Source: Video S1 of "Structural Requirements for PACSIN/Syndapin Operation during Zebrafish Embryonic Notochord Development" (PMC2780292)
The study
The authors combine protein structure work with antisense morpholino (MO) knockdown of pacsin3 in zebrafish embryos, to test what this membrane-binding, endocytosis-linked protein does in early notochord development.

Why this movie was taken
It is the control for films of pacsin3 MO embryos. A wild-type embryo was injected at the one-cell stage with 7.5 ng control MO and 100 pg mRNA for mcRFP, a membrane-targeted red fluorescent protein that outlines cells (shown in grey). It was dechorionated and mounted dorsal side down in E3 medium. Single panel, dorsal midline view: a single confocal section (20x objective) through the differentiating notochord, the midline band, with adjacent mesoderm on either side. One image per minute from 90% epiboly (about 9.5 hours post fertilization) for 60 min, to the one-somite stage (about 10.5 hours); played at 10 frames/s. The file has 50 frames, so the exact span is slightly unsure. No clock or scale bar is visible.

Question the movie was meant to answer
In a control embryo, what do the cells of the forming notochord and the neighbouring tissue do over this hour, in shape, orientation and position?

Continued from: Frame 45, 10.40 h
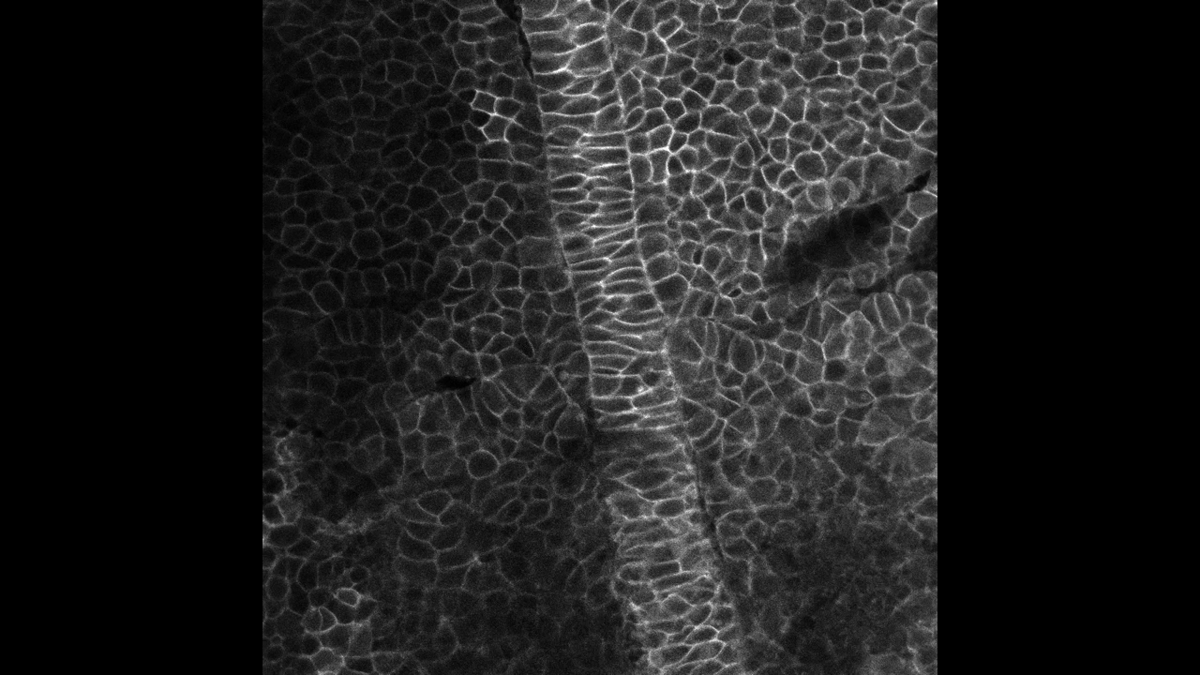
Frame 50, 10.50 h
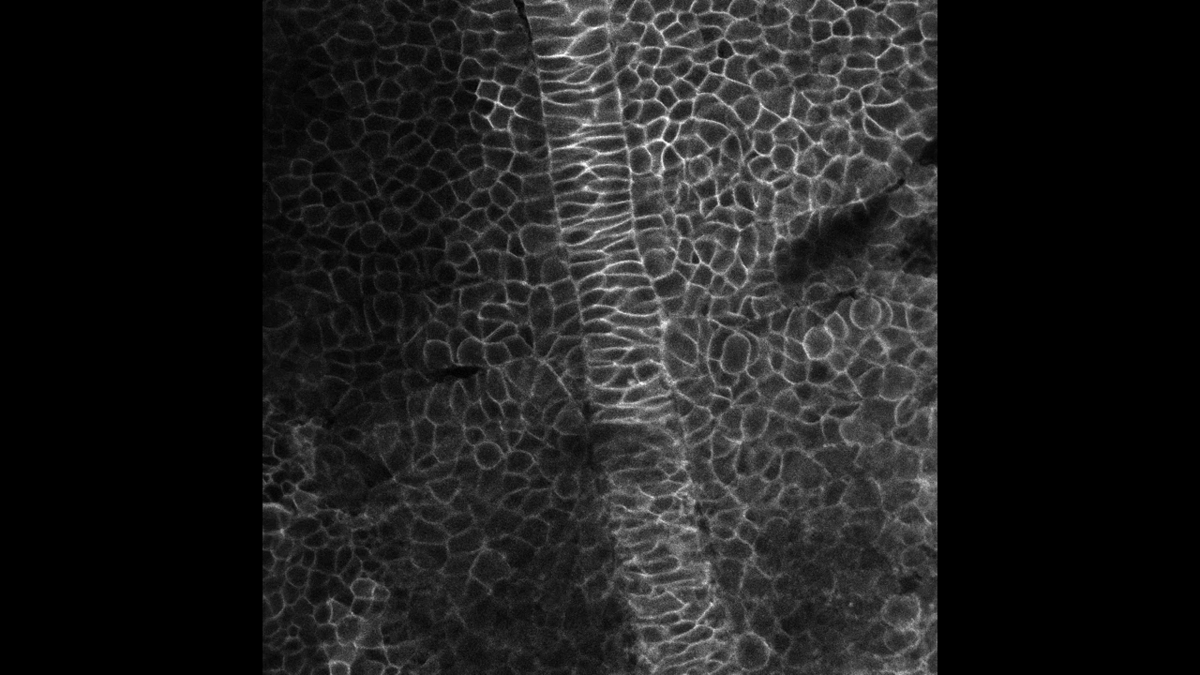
The paraxial mesoderm keeps dividing even where its probable somite border is forming. Just beside the lateral furrow, cells that stood upright round up over about four minutes and stay round. Closer to the rod, an oval cell becomes circular, then lengthens along the body axis with a slight waist at the end. This is probably anaphase, though no separated daughters are visible. The seam between furrow and rod remains traceable, so bordering cells seem to leave their upright shape for mitosis without erasing it. A true somite boundary is still unproven.

The notochord rod narrows by only about 2-5%, and the flanking slit lower down mostly closes as paraxial cells follow. More of its cells appear to span nearly the full width, supporting the approach to a stacked-coin array. Across the hour, this control rod became 35-40% narrower while the same stretch of tissue lengthened by a little over a third. Its cells thinned along the axis, and no mixing was visible at its borders; intercalation remains inferred.

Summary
The chordamesoderm turns a broad, several-cell-wide band into a slender rod, while paraxial mesoderm converges against it from both flanks without visible mixing. At 9.50 h, axial cells lie crosswise, about three to five abreast, with clefts along both flanks. Neighbouring tissue closes these clefts patchily, and some reopen briefly. Following the same stretch of tissue, the rod narrows steadily along its whole visible length: it is nearly a fifth narrower by 9.87 h and 35-40% narrower by 10.50 h, and it lengthens by a little over a third. Its cells become thinner along the axis but little changed in their crosswise length, so fewer fit across the rod, and many nearly span it. Planar-polarised mediolateral intercalation, known from other zebrafish work (PMC5882663), is the likeliest engine, probably supported by membrane and adhesion remodelling. Paraxial cells round up conspicuously from about 9.87 h and divide repeatedly, with clear pairs from about 9.91 h to 10.40 h. Transverse clefts, probably nascent somite furrows, extend toward the rod on one flank from about 9.87 h, face each other across it by 9.95 h, and consolidate by 10.26 h.

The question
The movie answers well for tissue shape, less so for individual cell behaviour. Control axial cells keep their crosswise orientation, become thinner along the axis and occupy roughly 40% fewer positions across the rod, which narrows as it lengthens; compare 9.50, 9.87 and 10.50 h. The final two to three abreast agrees with the two to four rows reported for wild-type embryos at the one-somite stage (PMC5319674). Paraxial cells move medially throughout, close most of the clefts and remain outside a smooth axial edge. They stay more polygonal or round, and some line up beside the probable furrow. The paired narrowing and lengthening argues for rearrangement rather than a mere change of focus. I could follow no complete neighbour exchange, however, and a single section cannot exclude some cells changing depth. Nothing here tests Pacsin3, which requires the knockdown films.

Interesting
1. Paraxial cells repeatedly round up and form pairs, whereas no axial division is convincing. Chordamesoderm may restrain mitosis because rounding would disrupt intercalation; gastrulating cells are known to lose their polarised shape when they divide, yet notochord extension also needs enough cells (PMC5319674). I am moderately sure of the contrast but unsure of its cause. Nuclear and cell-cycle reporters in 3D would measure it; forcing axial cells into mitosis would test whether narrowing suffers.

2. The axial edge stays smooth both beside open clefts and where the tissues touch, so separation does not need a gap. Edge tension, matrix or differential adhesion could maintain it; in Xenopus, high tension at contacts between unlike cells matters more than adhesion differences (PMC5537356). I am confident of the smooth edge, not the mechanism. Laser cuts, myosin and laminin imaging, and Eph/ephrin perturbation would distinguish these.

3. Cells beside the probable somite furrow round up and divide from soon after it appears (9.91 to 10.50 h), while the furrow or its seam remains traceable. Boundary formation may tolerate mitosis, with upright shape regained afterwards. I am fairly sure of the divisions, less of the furrow's identity. Later imaging with fibronectin and segmentation markers, plus mitotic blockade, would test this.

